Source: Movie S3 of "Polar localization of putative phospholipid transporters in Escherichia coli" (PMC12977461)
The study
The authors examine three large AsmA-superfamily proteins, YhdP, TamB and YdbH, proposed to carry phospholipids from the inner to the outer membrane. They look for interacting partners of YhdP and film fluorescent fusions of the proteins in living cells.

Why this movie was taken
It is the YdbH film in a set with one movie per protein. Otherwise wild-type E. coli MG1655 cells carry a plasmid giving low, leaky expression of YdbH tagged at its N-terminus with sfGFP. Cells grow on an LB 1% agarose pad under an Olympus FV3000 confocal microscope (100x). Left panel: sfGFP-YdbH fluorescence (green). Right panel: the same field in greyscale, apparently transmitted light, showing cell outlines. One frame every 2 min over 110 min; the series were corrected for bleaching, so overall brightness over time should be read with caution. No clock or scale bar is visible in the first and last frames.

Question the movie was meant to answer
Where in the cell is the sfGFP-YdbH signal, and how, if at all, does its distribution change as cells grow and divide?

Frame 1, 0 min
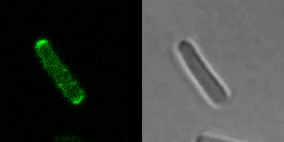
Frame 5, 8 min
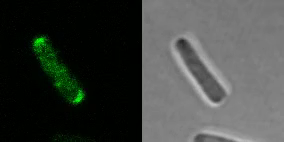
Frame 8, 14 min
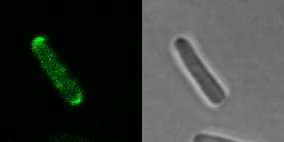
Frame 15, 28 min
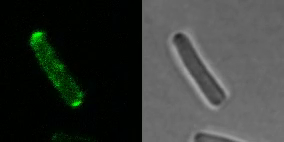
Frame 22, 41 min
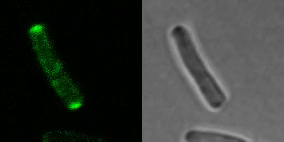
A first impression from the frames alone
YdbH is held in lasting caps at both poles, although growth and lipid demand lie mainly along the cylinder. Seen: both caps persist for 110 min through elongation, a growth pause, division and tilting, and stay well above the body signal. Established: most E. coli wall insertion occurs in the cylinder and poles are largely inert. Inference: a lipid-supply protein concentrated in inert regions is unexpected. The poles could be a storage or trapping site, a place of real lipid transfer, a curvature or cardiolipin-linked domain, or a site of clumped fusion. The film cannot separate these.

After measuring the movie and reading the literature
YdbH caps at both poles are already reported
A bacterial protein thought to help carry lipids to the outer membrane stays concentrated at both ends of one filmed cell for nearly two hours, which is what the source paper itself reports and discusses.

The tests that would decide mechanism (FRAP, a lipid tracer, native-level YdbH tagging, cardiolipin-null cells) are missing and cannot be run from the films. What can be tested is whether the caps are there, and they are.

In the one fully visible E. coli cell, sfGFP-YdbH forms a curved cap at 2 of 2 old poles in 57 of 57 frames, through elongation, a growth plateau, division and tilting. Caps average 3.7 and 3.3 times the cylinder signal. The series was bleach-corrected by histogram matching, so I also compared pixel ranks: the chance that a cap pixel outranks a body pixel never falls below 0.97 or 0.90. Saturation and repeated frames are not the cause.

The companion films sharpen this. With identical code, TamB ends are 5.2 and 4.1 times body, YdbH 2.9 and 3.5, and DedD, another inner membrane fusion, only 1.3 at both ends but 3.5 at its septum. One YhdP pole stays bright (2.5-4.9), while other poles in that film are dim. These are one cell per protein.

This is the paper's own headline. Title and abstract state polar localization, Fig 2B plots it for 100 YdbH cells, Fig 2F prints this film, and the text calls the signals static. The surprise, a lipid-supply protein at poles where envelope insertion is low, is also the authors' discussion point; they propose that lipids inserted at the poles spread sideways. Inert old poles are independently documented for outer membrane proteins, and lasting old-pole clusters are known for a chemoreceptor.

Evidence against a simple polar-transport reading is in Fig S4: sfGFP-YdbH supports growth as sole transporter but is then not polar. Polar caps are therefore not needed for viability. Those cells are wider, grow poorly and have a weak barrier, so the reverse reading, that lost polarity costs function, is not excluded. The fusion runs at full length, though its blot stops near 50 kDa and its barrier rescue is partial, as reported for YdbH. Plasmid-borne GFP fusions can accumulate at poles in an expression-dependent way, and native-level tagging was done only for YhdP, where enrichment was weaker.

Seen: persistent polar enrichment. Untested: immobility, cause and function. A persistent cap can still exchange protein. The filmed cell grows slowly and looks more polar than the population mean. The finding is real, already reported, and scores low.

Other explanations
All untested by the film; odds overlap and are for YdbH only.
1. Polar lipid transfer with lateral spread (authors' proposal): for, all three proteins are polar; against, YdbH supports growth while not polar. Conversely that strain's poor barrier could be read as a cost of lost polarity. About 0.3.
2. Non-productive store or trapped surplus while the diffuse pool works: for, Fig S4 and a constant body signal; against, chromosomal YhdP is still modestly polar. About 0.4.
3. Clumped plasmid-borne fusion: for, plasmid expression and expression-dependent polar patterns of other GFP fusions (PMC4123723); against, curved caps, full-length band on the blot (which stops near 50 kDa so free sfGFP is not excluded), and loss of polarity in the triple deletion with the same plasmid. About 0.15 as contributor.
4. Generic membrane geometry or optics: for, DedD ends are 1.3-1.6 times body; against, YdbH is at least twice that and free sfGFP is not polar. About 0.03 as whole cause.
5. Curvature or cardiolipin capture: no test here; may underlie 1 or 2.

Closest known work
Nearest: PMC12977461 (source, opened), same result, same film; nothing is left as new in the observation. PMC9242858 (opened, passages): little or no OMP biogenesis at old poles, BamA uniform including poles; same inert-pole idea, different proteins. PMC4123723 (opened, passages): polar patterns of GFP fusions depend on expression rate via aggregation and nucleoid occlusion; a rival, other proteins. PMC5957405 (opened, passages): Tsr is brighter and more stable at the old pole; lasting old-pole clusters are a known kind. PMC4280142 (search opening only): DcuS is polar yet mobile by FRAP. PMC13464000 and PMC8912898 (opened by keyword): no polar localization in the passages returned. PMC8593681 (search opening only): genetics.

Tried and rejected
Saturation, repeated frames and drift do not explain it. Bleach-correction distortion was addressed by rank AUC. Generic end brightness explains a minor part only (DedD; the septum shows that the code finds a real band). Discarded: the a check lower-pole trace after frame 41 (axis fit fails when daughters tilt), and the a check YhdP ratio (reference included background), replaced by a check. Rising cap-to-body ratio not taken as cap growth. New-pole signal was measured only as one combined junction peak (106 to 145 grey levels) and is not used.

